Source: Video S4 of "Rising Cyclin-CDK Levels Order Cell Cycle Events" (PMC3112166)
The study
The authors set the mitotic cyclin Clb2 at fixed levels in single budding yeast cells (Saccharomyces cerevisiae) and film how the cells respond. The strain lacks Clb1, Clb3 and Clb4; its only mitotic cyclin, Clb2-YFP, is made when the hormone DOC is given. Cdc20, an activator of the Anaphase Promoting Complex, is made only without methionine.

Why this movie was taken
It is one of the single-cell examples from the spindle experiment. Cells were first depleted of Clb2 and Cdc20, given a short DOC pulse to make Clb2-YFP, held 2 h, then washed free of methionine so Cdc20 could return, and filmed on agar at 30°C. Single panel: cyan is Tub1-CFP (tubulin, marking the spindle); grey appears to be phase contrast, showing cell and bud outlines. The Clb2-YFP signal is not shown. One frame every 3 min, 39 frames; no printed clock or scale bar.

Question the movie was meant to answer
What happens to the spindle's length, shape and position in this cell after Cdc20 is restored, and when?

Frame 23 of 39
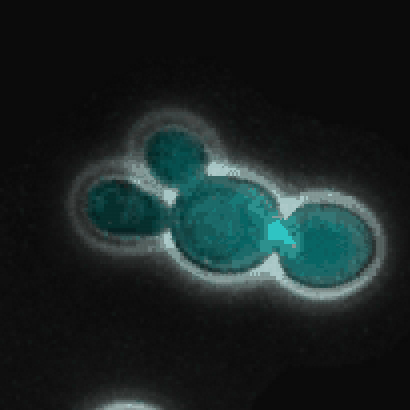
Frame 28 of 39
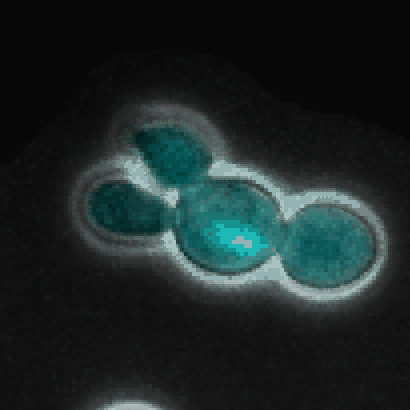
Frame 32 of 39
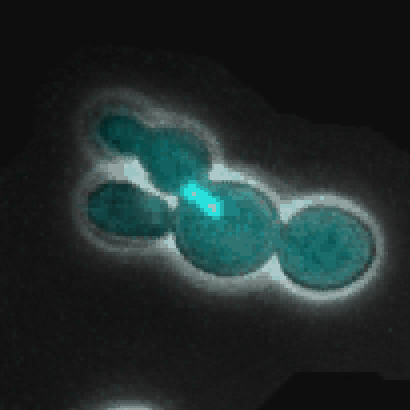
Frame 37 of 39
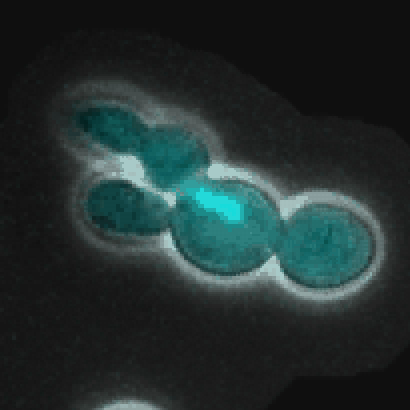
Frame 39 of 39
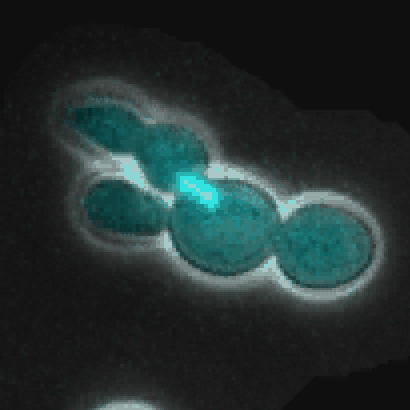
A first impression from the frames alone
The spindle travels between two buds without turning round, as if each pole were assigned to a different bud. Seen: after the new bud appears, the Tub1-CFP bar crosses the mother many times. In every clear frame its axis stays within about a quarter-turn, with one end toward the new bud and the other toward the right-hand bud or level with it. It is steepest at frames 21 and 33 and nearly level along the right-hand neck at frame 27. I see no sustained orientation at right angles to the line between the necks. Known: astral microtubules are pulled by cortical dynein or Kar9-myosin, and Kar9 normally loads mostly on one pole. Losing Clb4, as in this strain, can weaken that asymmetry. Inference: each pole may be tethered to its own bud, giving a tug-of-war in which the spindle slides along its axis. The notes describe competing buds but not the fixed polarity. Half-turns between 3-min frames cannot be excluded because the poles look alike.

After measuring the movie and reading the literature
Short spindle shuttles between two bud necks, aligned
In one yeast cell that grew an extra bud without dividing, the short spindle shuttled between two bud openings while lying roughly along the line joining them, but a spindle in a cell with one bud was about as well aligned, and the ends were not marked, so the movie cannot show that each end belongs to its own bud.

First, what could not be tested: the poles are unlabelled, Kar9 is not shown, frames are three minutes apart, and only one two-bud cell exists. "Each pole has its own bud" is therefore untested.

The description itself holds. In this cell, after the new bud appears, the short spindle changes side 11 times in an hour. In 21 of 21 frames its axis lies within 33 degrees of the line joining the two necks: mean 31.8 against 34 degrees, circular SD 14.5. Threshold and drift checks do not alter this.

The interpretation lacks specific support. If two buds each holding a pole caused the alignment, a spindle with one receiving bud might be less confined. In Video S2, one one-bud cell, SD is 16.7 degrees over 25 frames; here, in frames 8-18, it is 15.0. Once, at frame 16, the spindle touched the old left bud's neck at 34 degrees, before the new bud was visible. The necks lie roughly across the mother, so a bar threaded through one already points toward the other. Pulling on whichever end is nearer would suffice; that is inference.

Several measurements go the other way. All frames 1-18 pooled are less confined (SD 28.7; p=0.0018), and my split at frame 8 was made after seeing the data. The mean axis moves toward the neck line once the new bud grows. S2's spindle stays at its neck, so it does not test a crossing. Only one of 21 frames (24) has both ends more than 25 pixels from a neck, so free alignment is barely sampled. Upper-left visits rise from 1 of 18 to 9 of 21 frames (p=0.011, serial), which suggests the second bud competes for position.

Half-turns between frames cannot be excluded: Cdc20-depleted spindles reorient abruptly in under 1-2 minutes (PMC5365125). The end nearer a neck tends to be brighter (rho -0.39 to -0.65 by method), which could fit one strong pole leading both ways, but background beside the bar also varies with position.

The source paper prints this cell in Figure 5B at both necks, to show non-elongation; I found no comment on axis or movement. The nearest opened paper, PMC5365125, reports shuttling through one neck; PMC7895971 links Clb4 to Kar9 asymmetry. What remains new is one cell's alternation and axis between two buds. Two classic papers could not be opened.

Verdict: a real behaviour in one cell, a two-bud example of known shuttling; fixed pole-to-bud assignment about 0.18.

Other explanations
(1) Each pole stably engages its own bud (e.g. Kar9 on both poles after Clb4 loss), about 0.18. FOR: 11 side switches with no perpendicular frame (0 of 21) and no extra rotation in long steps; Cdk1/Clb4 promotes Kar9 asymmetry, and phospho-site mutation raises Kar9 symmetry (PMC7895971); best-fitting constant line is neck to neck. AGAINST: similar confinement with one bud; at frame 26 the whole bar, both poles, is inside the right bud. (2) One dominant pole leads into both buds, with half-turns between frames, about 0.10. It needs about 11 half-turns in 60 min. FOR: comparable arrested spindles change orientation abruptly in under 1-2 min (PMC5365125); the end nearer a neck tends to be brighter: rho -0.65 (p=0.0014) in green+blue and -0.53 (p=0.013) in cyan-minus-red; after flank subtraction -0.39 (p=0.08) and -0.62 (p=0.0025). AGAINST: no frame caught turning; flank background itself varies with position (rho -0.30, p=0.18; +0.55, p=0.010) and so does phase (red) (flank -0.51, p=0.018), and the core saturates, so brightness is suggestive at most. Bright leading ends would also fit alternate capture. (3) Segmentation, saturation or drift artefact, about 0.02: thresholds and registration do not support it.

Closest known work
Nearest opened: PMC5365125 (passages): MET3-CDC20 depletion; the whole spindle and its poles repeatedly cross one bud neck; complete displacement in about 38% of cells per 15 min; orientation and position change abruptly in under 1-2 min. Same: shuttling of a short spindle. Differs: one bud, Clb1-4 not removed as here, no two-bud axis. What is left as new: one cell's axis and alternation between two buds. PMC7895971 (opened, passages): Cdk1/Clb4 promotes Kar9 asymmetry; symmetric Kar9 is believed able to direct both poles to the bud. Same: the proposed mechanism. Differs: one bud, poles labelled. PMC3983083 (opened, passages): astral pivoting, spindle translation and rotation toward the bud with retractions; one bud. PMC10120774 (opened, passages): rebudding of metaphase-arrested cells after Cdk1 inhibition; no spindle tracking in the passages read. PMC2289680 and PMC2115953 could not be opened.

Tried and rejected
Geometric models (RMS, frames 19-39): neck line 14.7, right neck 21.3, bisector 24.8, new neck 29.7, nearest neck 31.6, radial 39.3. For 9 mid-mother frames neck line, right neck and bisector tie (14.4, 13.8, 14.3), so the models do not separate the hypotheses. Angle versus position: rho -0.35, p=0.12. End brightness as a pole marker: significant in some channels but confounded (all values under rivals). Rayleigh p-values are not relied on, since frames are serial. Ten literature searches gave no two-bud pole study.

